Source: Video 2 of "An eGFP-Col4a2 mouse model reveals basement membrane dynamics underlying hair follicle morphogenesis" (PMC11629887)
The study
The authors made knock-in mice whose own collagen IV alpha 2 chain (COL4A2), a core basement membrane protein, carries a fluorescent tag. They film pieces of embryonic back skin in culture to follow the basement membrane while hair follicles form.

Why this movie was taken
It is a FRAP (fluorescence recovery after photobleaching) experiment on a developing hair follicle in cultured skin from an E12.5 eGFP-Col4a2 embryo, with no inhibitor mentioned. Green is eGFP-COL4A2, marking basement membrane; cells are not labelled. Selected stretches were bleached with a laser. Arrowheads, shown in the first and last frames, mark these regions; by the matching figure, blue is the follicle tip, orange the lower stalk and gray the junction between follicle and interfollicular epidermis (the video caption does not define the colours). Single panel, confocal, one frame about every 10 min; printed clock 0:00:00 to 5:43:35 (h:min:s). Scale bar 10 µm.

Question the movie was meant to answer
What happens to the eGFP-COL4A2 signal in each bleached stretch over time, and does it depend on position along the follicle?

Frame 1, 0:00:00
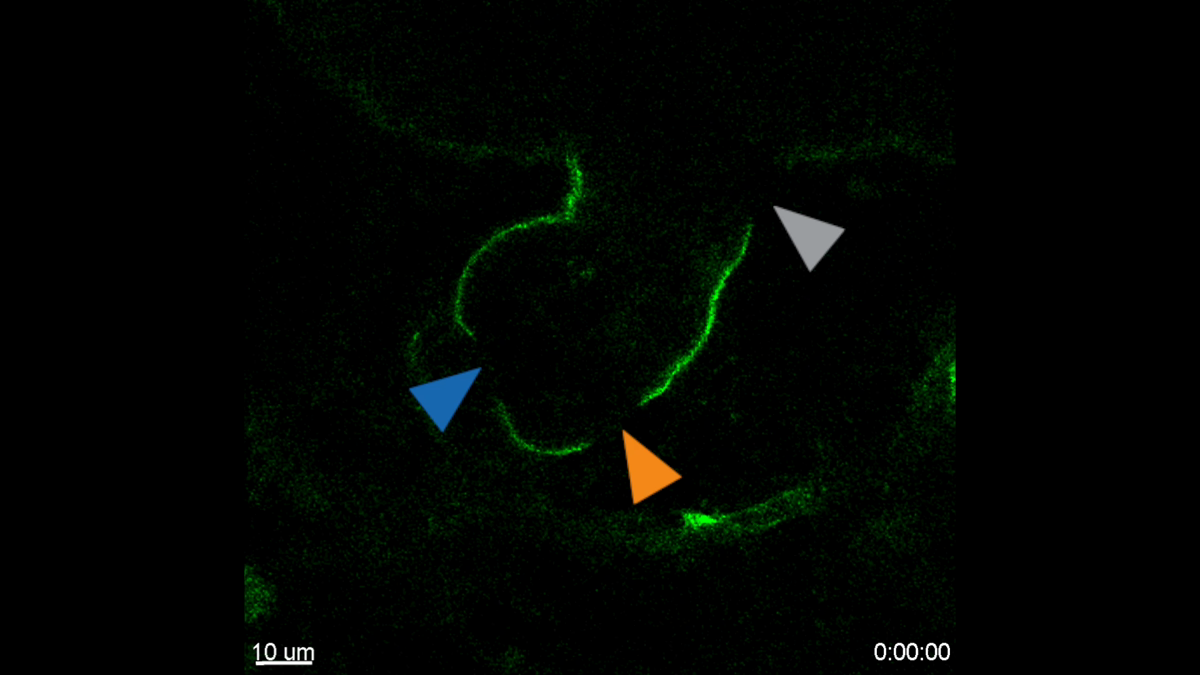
A hair follicle bud is growing down from the epidermis into the dermis, wrapped in a basement membrane that continues from the interfollicular epidermis down the stalk and around the tip. Epithelial cells, unlabelled here, fill the dark interior, and mesenchymal cells lie outside. COL4A2 is secreted in trimers with α1 chains, which in other systems assemble into a crosslinked network tied to laminin by nidogen and perlecan. That network supports the epithelium, yet a growing bud must keep enlarging and reshaping it.

Bleaching tests how this happens. It destroys the fluorescence of eGFP-COL4A2 but probably leaves the matrix itself in place, so the three gaps, at the tip, lower stalk and follicle–epidermis junction, need not be breaks. Diffuse refilling would suggest that new collagen IV is being incorporated; signal creeping in from the edges would suggest lateral movement. A gap that stays dark and changes length would report stretching or compaction of old matrix.

At time zero all three stretches are essentially dark with fairly abrupt ends. Unbleached COL4A2 is strongest along the stalk flank and about one-half to two-thirds as strong around the tip, suggesting regional differences in collagen IV density, although section angle could contribute. A faint, patchy arc beside the tip may be collagen IV around the dermal condensate, as described in other skin (PMC10557719). The bright dermal strand is probably vessel basement membrane.

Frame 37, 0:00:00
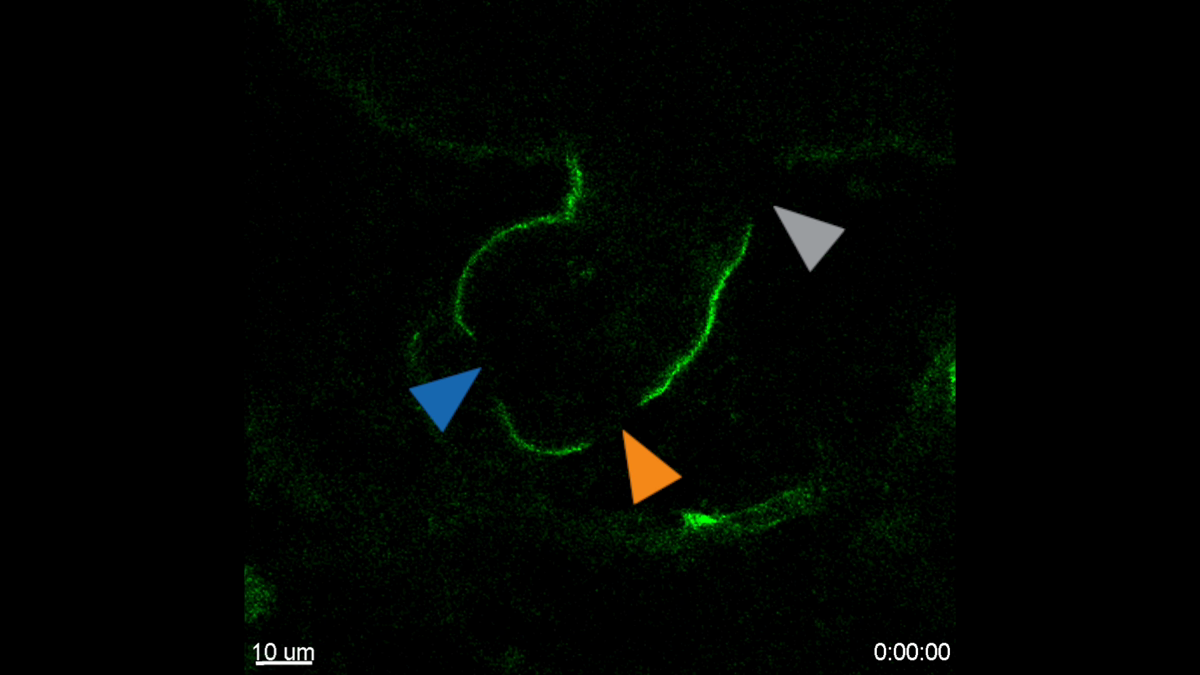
The follicle and its basement membrane have not had time to do anything here: the printed clock still reads 0:00:00 and the eGFP-COL4A2 pattern is unchanged, so this is the first time point being held. The three bleached stretches staying dark therefore says nothing yet about how stable collagen IV is at the tip, lower stalk or junction. The biological comparison starts only once the clock advances, and this state, with all three stretches dark between still-fluorescent flanks, is the baseline for judging it.

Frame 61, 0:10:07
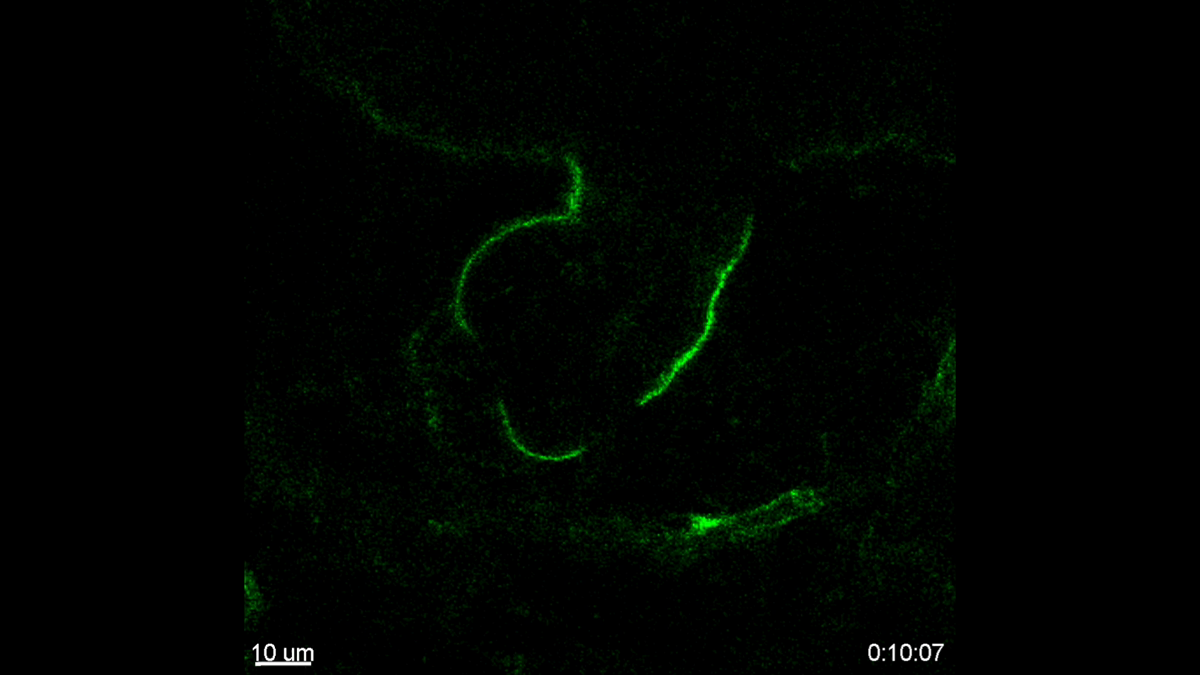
Collagen IV around the follicle behaves as a fixed network over these first ten minutes. The tip, lower stalk and junction stretches all remain dark, and the fluorescent basement membrane beside each keeps a distinct edge in nearly the same place. If much of the eGFP-COL4A2 could slide freely along the sheet, the edges should have begun to blur and the gaps to fill from their sides. Their persistence instead fits trimers held by crosslinks and by binding to other matrix proteins.

This does not yet rule out new incorporation. Cells must fold, secrete and assemble collagen IV trimers, so the amount added in ten minutes could easily be too small to see against this weak signal. The gaps have not clearly changed length either, so there is no sign yet of local stretching or compaction. Slight differences in the bud's outline and the dermal strand are small enough to be tissue drift or a change in focal plane.

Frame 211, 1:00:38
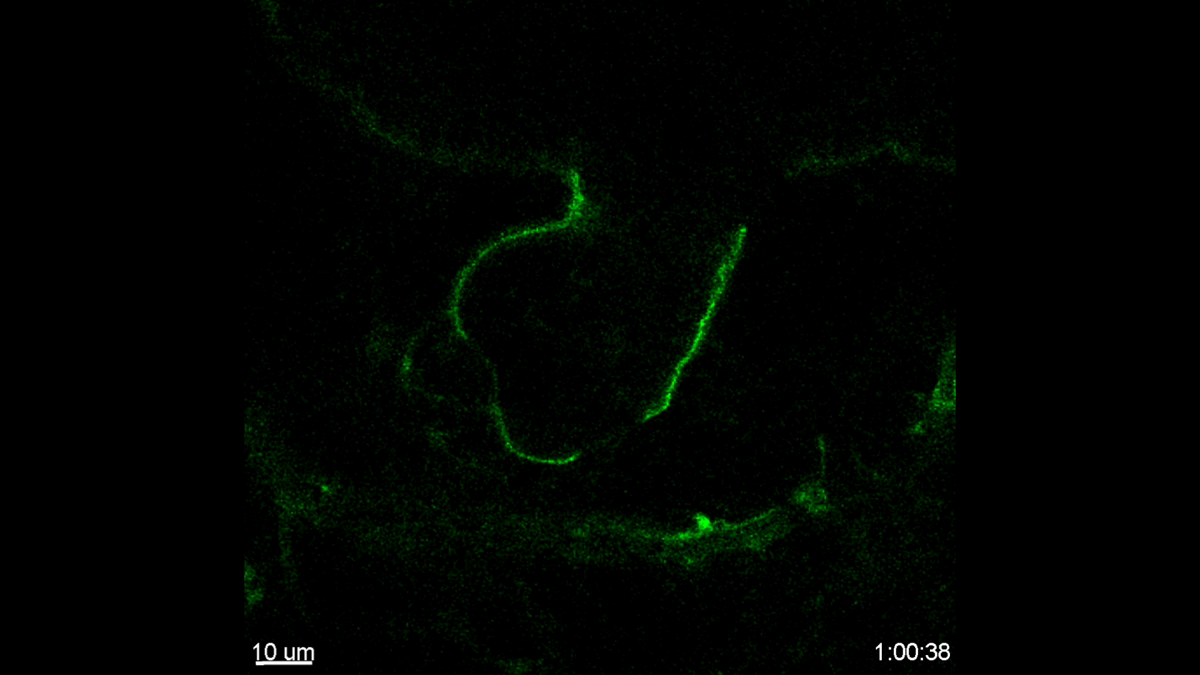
Tip cells, or their neighbours, now appear to be adding new collagen IV to the basement membrane. A thin, faint eGFP-COL4A2 line has come up across the bleached tip stretch over the past 50 minutes, to about a fifth to a quarter of the unbleached membrane beside it. It was at first stronger in the half nearer the tip's lowest point, but now spans the gap more evenly, while the bright ends stay recognisable. This fits newly secreted trimers joining along the sheet better than old network sliding in, although some early spread from that one edge cannot be excluded. The lower-stalk stretch shows at most a trace, and the junction stays dark, so recovery already seems to depend on position, with turnover probably fastest at the tip.

The stalk flank has changed from a wavy line to a nearly straight one with a bend at its lower end, without obviously changing length. The epithelium or surrounding dermis is therefore probably bending existing matrix, though a shift in focal plane could contribute. The dermal strand also changes shape, perhaps through vessel remodelling.

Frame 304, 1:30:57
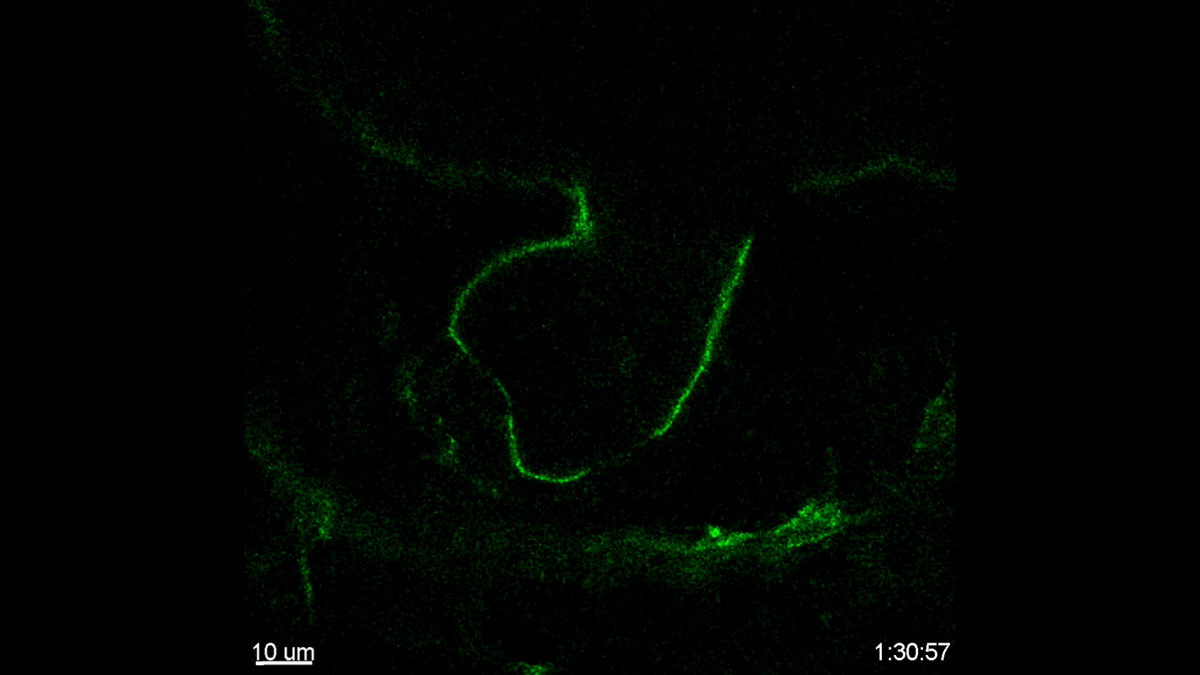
Collagen IV incorporation at the tip continues. The eGFP-COL4A2 line across the bleached stretch is brighter than at one hour and now almost joins its flanks, leaving only a short weak spot. This supports the earlier reading that new trimers are joining the sheet there. The recovered line is stronger toward one end, though, so uneven incorporation or a small contribution from matrix movement remains possible. The lower stalk carries only a faint, broken trace and the junction is still dark, so the positional difference is widening. At these two sites the old network is probably replaced slowly, and neither gap has clearly changed length.

The stalk flank has lost its abrupt lower bend and now bows gently, at much the same length. Its matrix therefore appears to flex without measurable stretching, probably as neighbouring cells push or pull on it. The tip outline has become more angular beside the recovering stretch, suggesting local reshaping where turnover is fastest, but this does not show that one causes the other.

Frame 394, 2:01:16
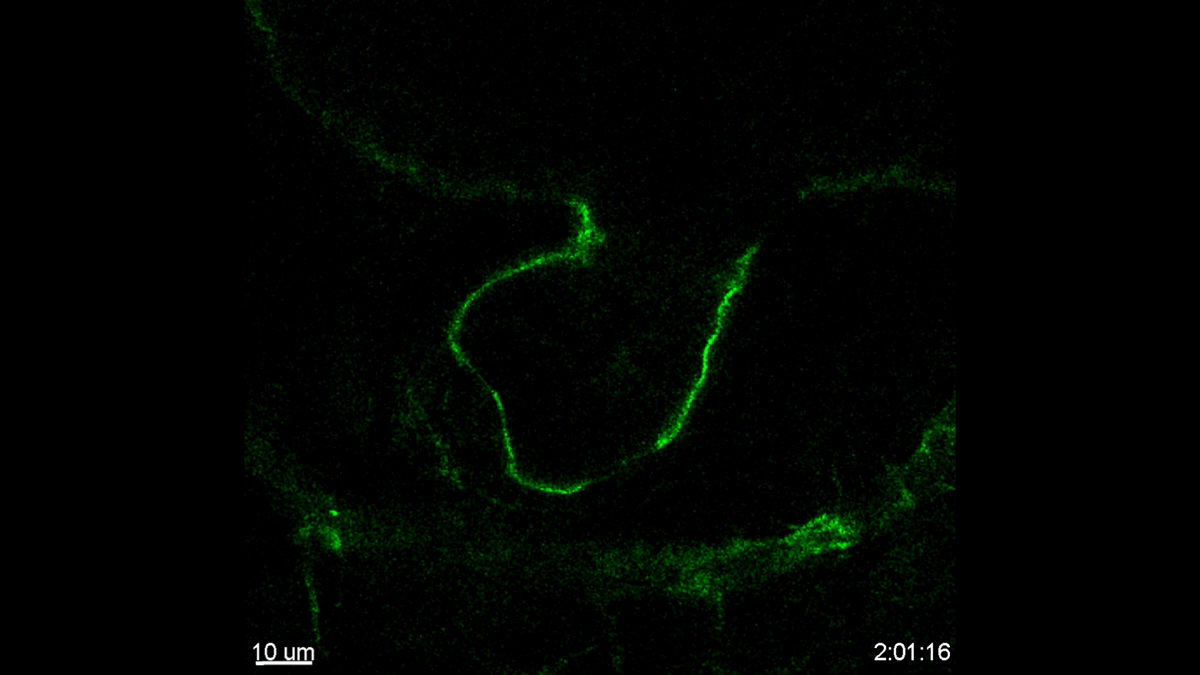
Collagen IV is now being added visibly at the lower stalk too, but slowly. The faint, broken trace there has become a dim, nearly continuous eGFP-COL4A2 line, still far weaker than the flanks. It rises along the whole stretch while the flank ends stay distinct, which argues for new trimers joining older matrix rather than lateral sliding. At the tip, a thin line now bridges the former weak spot, although it remains dimmer than its surroundings. The junction is still dark after two hours, so its collagen IV is probably replaced most slowly, or little is secreted there.

The lower-stalk and junction gaps keep roughly their original lengths, so the old network is not measurably stretching. The stalk flank nevertheless develops small kinks and its upper part broadens, probably as cells deform the sheet or tilt it within the optical section. The tip's indentation has also flattened, showing that local shape remains changeable. The bud and epidermis shift together, so this is not evidence of downgrowth.

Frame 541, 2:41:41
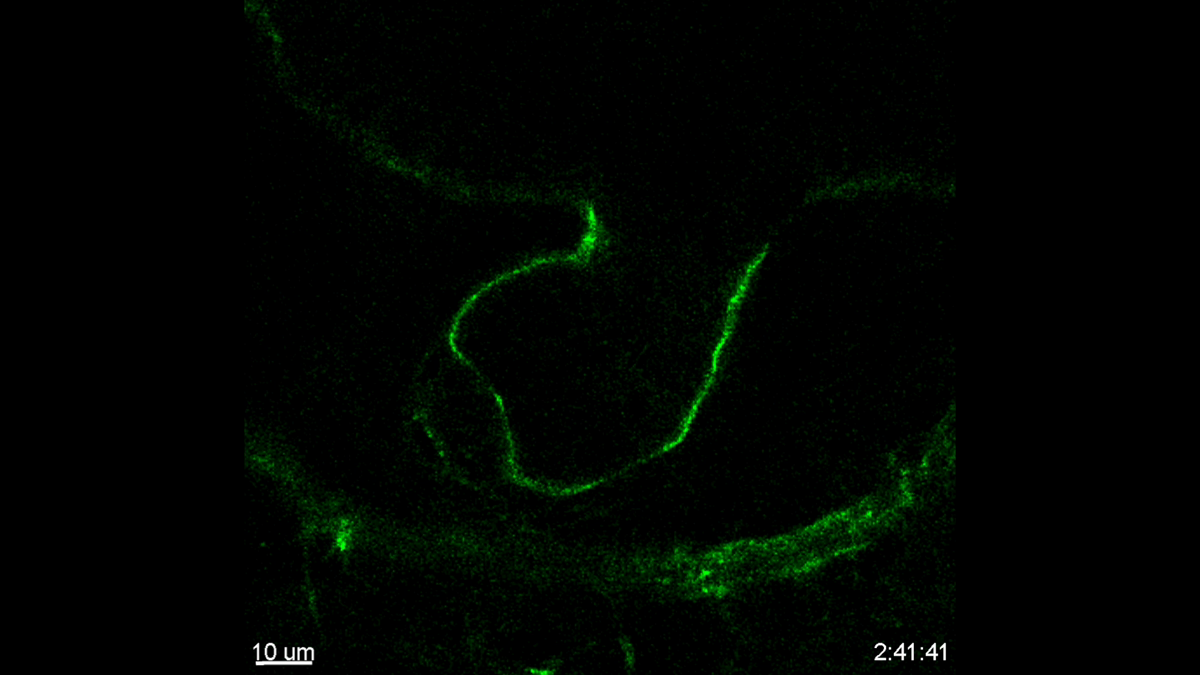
Collagen IV incorporation at the lower stalk has now almost closed that stretch optically. The dim line seen at two hours has brightened along much of its length and runs more smoothly into both flanks, although it is still only about a third as strong as they are. The visible gap is slightly shorter, but its edges are being blurred by recovery, so compaction cannot be inferred. At the tip, the bridge has changed little and remains thin, so the lower stalk is catching up. At the junction a very faint, broken trace now rises above background, so collagen IV may be starting to join there too, far more slowly.

The bud also widens gradually. The stalk flank moves about 2 µm outward at its lower end while the opposite side stays put, leaving a sharper corner beside the recovering stretch. Epithelial growth or rearrangement could be pushing the sheet outward, though a focal shift might contribute. In the dermis, the bright clump resolves into two roughly parallel walls, perhaps a vessel remodelling or entering the section.

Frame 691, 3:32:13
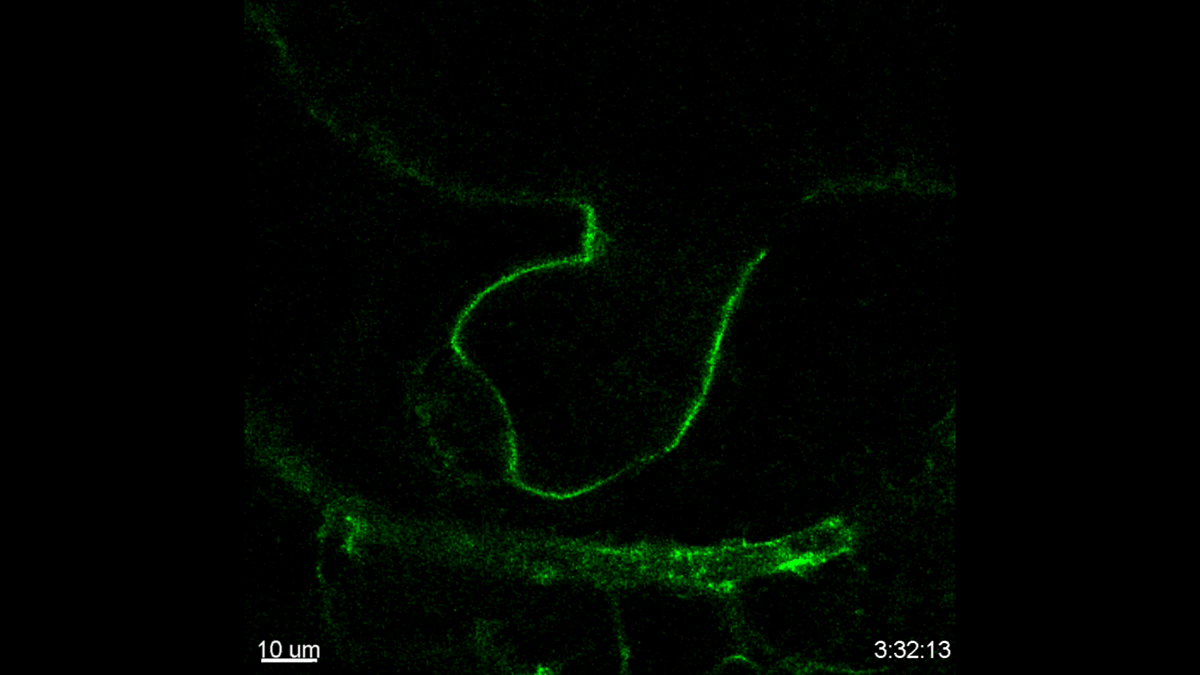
Collagen IV at the tip and lower stalk now forms continuous eGFP-COL4A2 lines through both bleached stretches, so further incorporation adds density rather than closing gaps. The tip line carries about half the signal of its unbleached neighbours and the lower stalk a little over a third, weakest beside its corner with the flank. Recovery there is real but incomplete. The junction is no longer fully dark: the trace that appeared at 2:41 persists as a thin, broken line between recognisable ends, roughly a tenth as strong as the neighbouring epidermal membrane. Its gap keeps its length, which fits very slow replacement without marked stretching.

The tip sheet also loses its angular kink and becomes a smooth curve, suggesting that the membrane stays pliable as it is renewed, probably under changing cell forces. Small bends appear in the stalk flank and smooth out within about 20–30 minutes, fitting reversible flexing of existing matrix.

In the dermis, the vessel-like structure now appears closed at one end. Its continuation fades gradually, so tilt out of the optical section is as plausible as vessel retraction.

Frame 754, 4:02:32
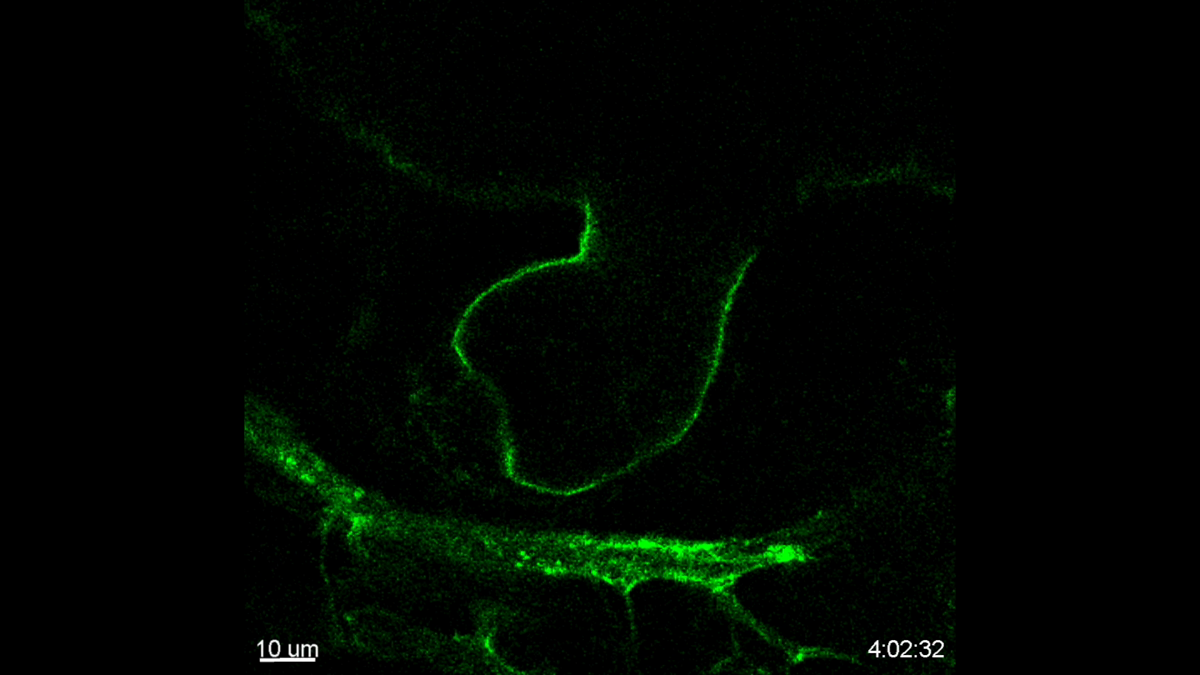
The follicle is now mostly reshaping a basement membrane that is already continuous at the tip and lower stalk, with little sign of further collagen IV build-up since 3:32. The eGFP-COL4A2 lines across both stretches persist but are no brighter, and part of the tip line looks weaker. That line has broadened without losing total signal, and several unbleached membranes also dim or blur, so this probably reflects tilt or a focal shift rather than collagen loss. The junction keeps its very faint, broken line between tapering ends, no stronger than before and still consistent with slow replacement.

The corner between the stalk flank and lower-stalk stretch rounds off gradually as the lower flank bows outward. Renewed and older matrix therefore bend together, probably under epithelial pressure or dermal pull.

In the dermis, the vessel-like structure shows sharper walls and two side branches, joined by a smooth arch. These may be endothelial sprouts, existing capillaries or matrix sleeves. They were already faintly present, so their clarity need not mean growth. The previously closed end now fades out, favouring tilt over a true blind end.

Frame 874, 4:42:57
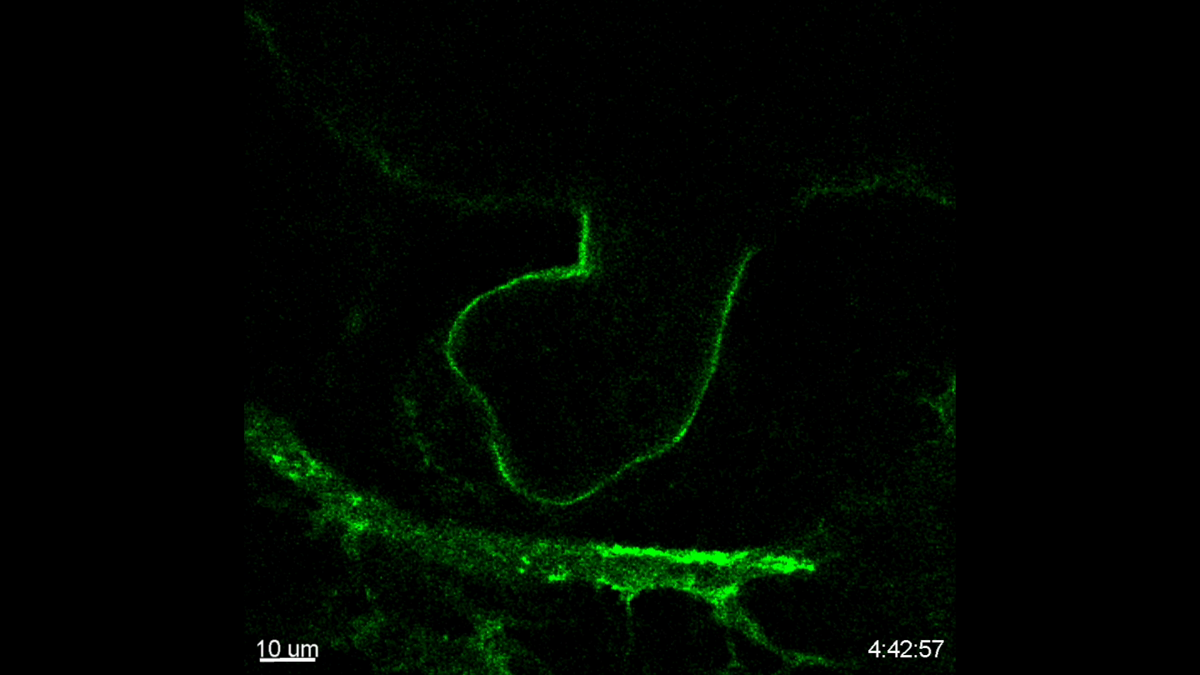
The bud is still changing shape without breaking the basement membrane renewed at its tip and lower stalk. The part of the tip line that looked weak at four hours is sharper again, supporting a focal shift rather than collagen loss then. The total tip signal has also risen by roughly a third to a half since 4:02, while unbleached membrane on either side has not brightened. Collagen IV addition therefore probably continues there, although the line is broader and tilt could contribute. The lower stalk changes little. The junction line remains very faint and broken, with no clear further gain at a similar gap length.

Most reshaping comes after 4:22. The tip's angular corner becomes a smooth curve, and its indented side moves outward by about 2 µm. The lower-stalk corner sharpens again above a shallow inward bend, so its earlier rounding was temporary. Uneven epithelial pressure or dermal resistance probably flexes the sheet. The tip's lowest point also shifts about 2 µm deeper, but the neck and vessel-like structure move similarly, so this is not clear downgrowth.

COL4A2 signal gathers along that structure's follicle-facing wall, perhaps through matrix alignment or tilt.

